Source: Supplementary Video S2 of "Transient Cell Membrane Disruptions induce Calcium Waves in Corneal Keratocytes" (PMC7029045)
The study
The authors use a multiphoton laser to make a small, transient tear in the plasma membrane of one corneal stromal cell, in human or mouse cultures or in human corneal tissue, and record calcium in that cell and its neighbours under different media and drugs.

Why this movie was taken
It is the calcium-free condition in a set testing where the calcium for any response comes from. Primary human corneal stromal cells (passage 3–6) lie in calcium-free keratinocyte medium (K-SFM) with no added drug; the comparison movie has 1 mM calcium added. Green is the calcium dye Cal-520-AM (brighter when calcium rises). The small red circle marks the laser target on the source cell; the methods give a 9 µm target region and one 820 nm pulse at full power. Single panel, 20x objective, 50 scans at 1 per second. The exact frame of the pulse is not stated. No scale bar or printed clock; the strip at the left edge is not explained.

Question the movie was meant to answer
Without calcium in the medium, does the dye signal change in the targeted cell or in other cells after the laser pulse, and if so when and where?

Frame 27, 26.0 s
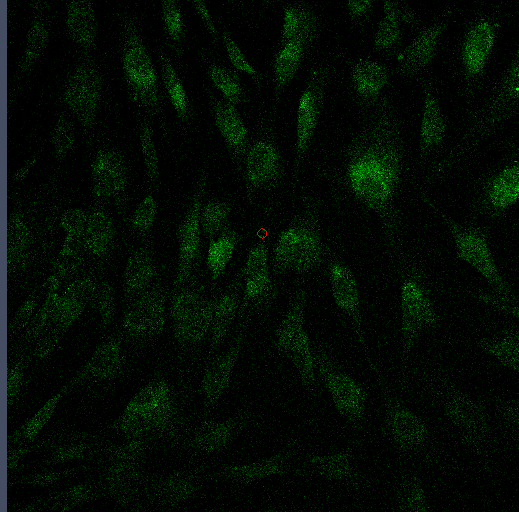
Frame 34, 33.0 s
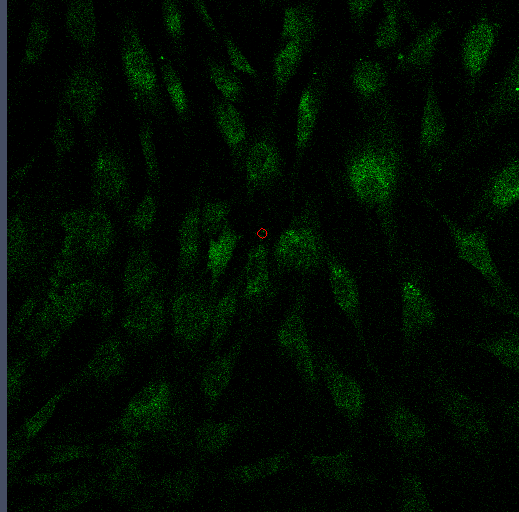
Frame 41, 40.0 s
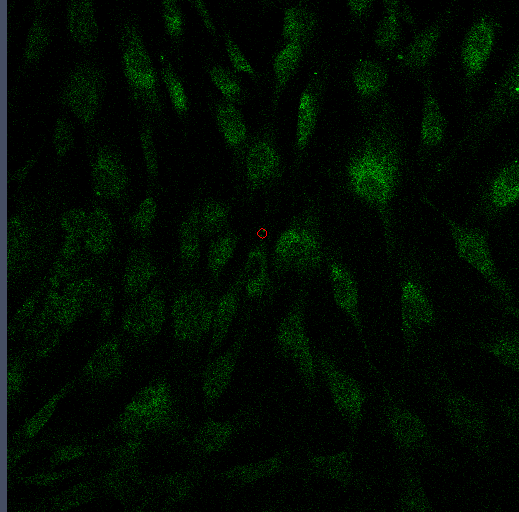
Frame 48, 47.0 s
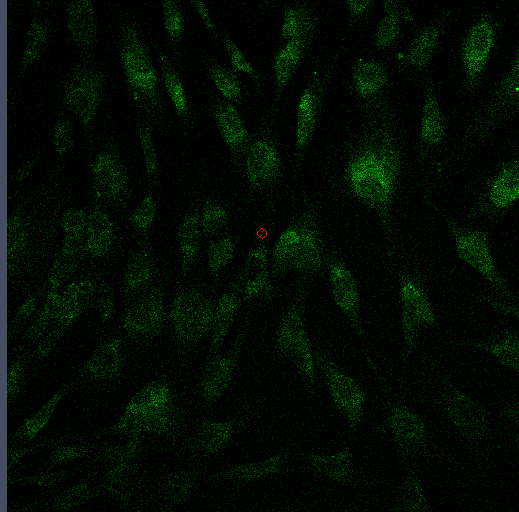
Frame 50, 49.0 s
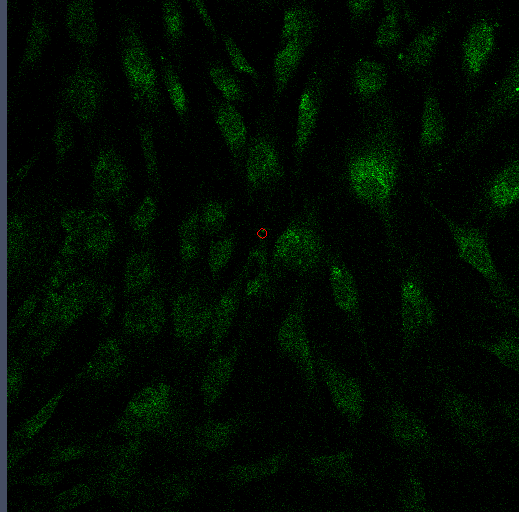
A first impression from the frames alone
The wounded cell falls below its own pre-wound signal and keeps dimming while other cells hold steady. Frames: the mid-body is back to its starting signal by about 33 s, is nearly a third below it at 40 s and is about half of it at 49 s, leaving a faint rim around a dark oval. Cells elsewhere hold steady, so field-wide bleaching is not the cause. Established: resealing in many cells needs external calcium. Inference: dye may be leaking through a tear that stays partly open without calcium, so the falling dye signal could itself be a slow readout of failed resealing. It also means part of the apparent calcium recovery may be dye loss. Local bleaching by the pulse would act at once and does not easily explain the continued late fall. Nuclear or cytosolic calcium dropping below rest, or cell thinning, remain possible.

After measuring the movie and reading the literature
Torn cell ends dimmer than it started
After a laser tears a corneal cell in calcium-free medium its calcium glow flares and then sinks below where it started, in 4 of 4 such cells that flared; dye leaking out is the likeliest reason, but it was not tested directly.

The direct tests for dye leakage, an inert reference dye and an entry dye, do not exist in these movies, and the one spatial test that could be run did not support leakage at the wound. What follows is therefore firm on the observation and cautious on the cause.

A cell torn by the laser in calcium-free medium flares at once and fades past its own starting level. Over the nucleus the signal starts at 23.8, peaks at 175 and ends at 13.4, or 0.56 of the start (CI 0.46-0.70). The whole flash-defined cell ends at 0.74, lower than any of 1374 copies of its outline elsewhere. Drift, frame repeats and field bleaching are negligible. Two corrections: the bright lump beside the nucleus does not fall below its start (1.07), and frames 43-50 cannot be told from flat.

The targeted cell also ends low with thapsigargin (0.59), with ryanodine (0.72) and in mouse cells (0.70): 4 of 4 calcium-free cells that flared. None of 9 unwounded neighbours that flared in those media ended below 0.9, after setting aside two regions that are ends of the source cells and one with almost no baseline. A flare alone does not cause the undershoot; being the target does.

Smooth nuclear and process signal disappears while a grainy rim stays, as expected if free dye is lost and organelle dye remains. Calcium below rest is the main rival; it sits poorly with the deepest loss under thapsigargin and with loss beside the wound in 1 mM calcium (0.42), though retraction could explain the latter. Against leakage at the tear, fading was faster farther from it in two movies, unrelated in two, and faster nearby only in one with 7 patches; an earlier half-time measure had been mixed. I put dye loss at about 60%.

That missing calcium keeps the hole open is not shown: the 1 mM movie also loses signal beside its wound, with one movie per condition. The BAPTA movie is uninformative.

The paper does not report this in the text and figures examined (Figs 1-3, 7, 8 and the legends supplement); its time plot excludes the source cell, and its neighbour statistics are untouched. Persistent loss of a loaded dye after wounding in low calcium is a standard sign of failed resealing (PMC3413670; PMC5769656). What is left as new is one example in corneal stromal cells, with a warning that a fading source cell need not mean calcium recovery.

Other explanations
1. Free calcium truly below rest (store depletion, efflux, overactive pumps), about 20%. For: single-wavelength dye, calcium-free medium, 15 min pre-wash, no leak gradient. Against: thapsigargin gives the deepest loss, 0.59; S1 loses signal near the wound despite 1 mM Ca; 0 of 9 flared neighbours in the same media undershoot. No chelator is mentioned in the Methods passage, so trace calcium would tend to keep an opened cell bright (inference).
2. Thinning, retraction or focus change of the wounded cell, about 13% alone and plausible as a contributor. For: processes near the circle vanish in S1 and S3, which also weakens the S1 evidence for dye loss. Against: in S2 the outline and perinuclear lump keep position while the nucleus empties.
3. Photobleaching, about 3%. The pulse acts at once, the fall is slow; the field is flat; flared neighbours do not fall.
4. Noise in the one baseline frame or ROI choice, under 2%: bootstrap and shifted masks exclude it.
5. Dye export by transporters: not tested, low.
S5 (BAPTA): cell body 0.98, one region beyond the wound 0.74 and the next 1.33, all noisy. With no clear flare it cannot show whether the membrane opened; if it did open, the steady body would count against leakage.

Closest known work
Nearest: PMC3413670 (opened, passages): MDCK cells loaded with calcein red-orange AM; a persistent fluorescence decrease after a needle wound, as in 0.1 mM Ca Ringer's, is defined as dye loss from failed resealing; successful cells keep about 79%. Same readout and logic; differs in cell, needle wound and non-calcium dye. Left as new: only the example, a calcium dye undershooting in 4 laser-wounded corneal stromal cells.
PMC5769656 (opened, passages): same assay, credited to Steinhardt et al. 1994.
PMC4197445 (opened, passages): Dictyostelium; CytoRed leak stops in 3.5 s; without Ca 82% fail to repair and rupture.
PMC5964096 (opened, passages): laser wounds do not close without Ca in Dictyostelium; annexin C1-GFP gradually fades on rupture.
PMC7895973 (opened, passages): takes the calcium-signal maximum as hole closure and the later fall as pumping; the dye-loss ambiguity was not found in the passages read.
PMC11023258 (opened, passages): same group's corneal epithelium study; one source-cell trace in vivo; dye loss not found in the passages read.

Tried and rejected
Leak gradient: first half-time test looked supportive in S2, S3 and S1 but not S4; a fixed-window rate test went the other way in S2 and S4 and was null in S3 and S1. Rejected as evidence. Automatic source mask in S1 merged with flaring neighbours (8382 px, ratio 1.70), so small ROIs were used. Drift, repeats, saturation and field bleaching do not explain the fall. Flared neighbours undershooting: not seen, 0 of 9 calcium-free. Dye plume outside the cell: none seen (1.02 beside, 1.18 below), uninformative because dye dilutes and is dim without calcium. 'Still falling at the end' rejected for frames 43-50.

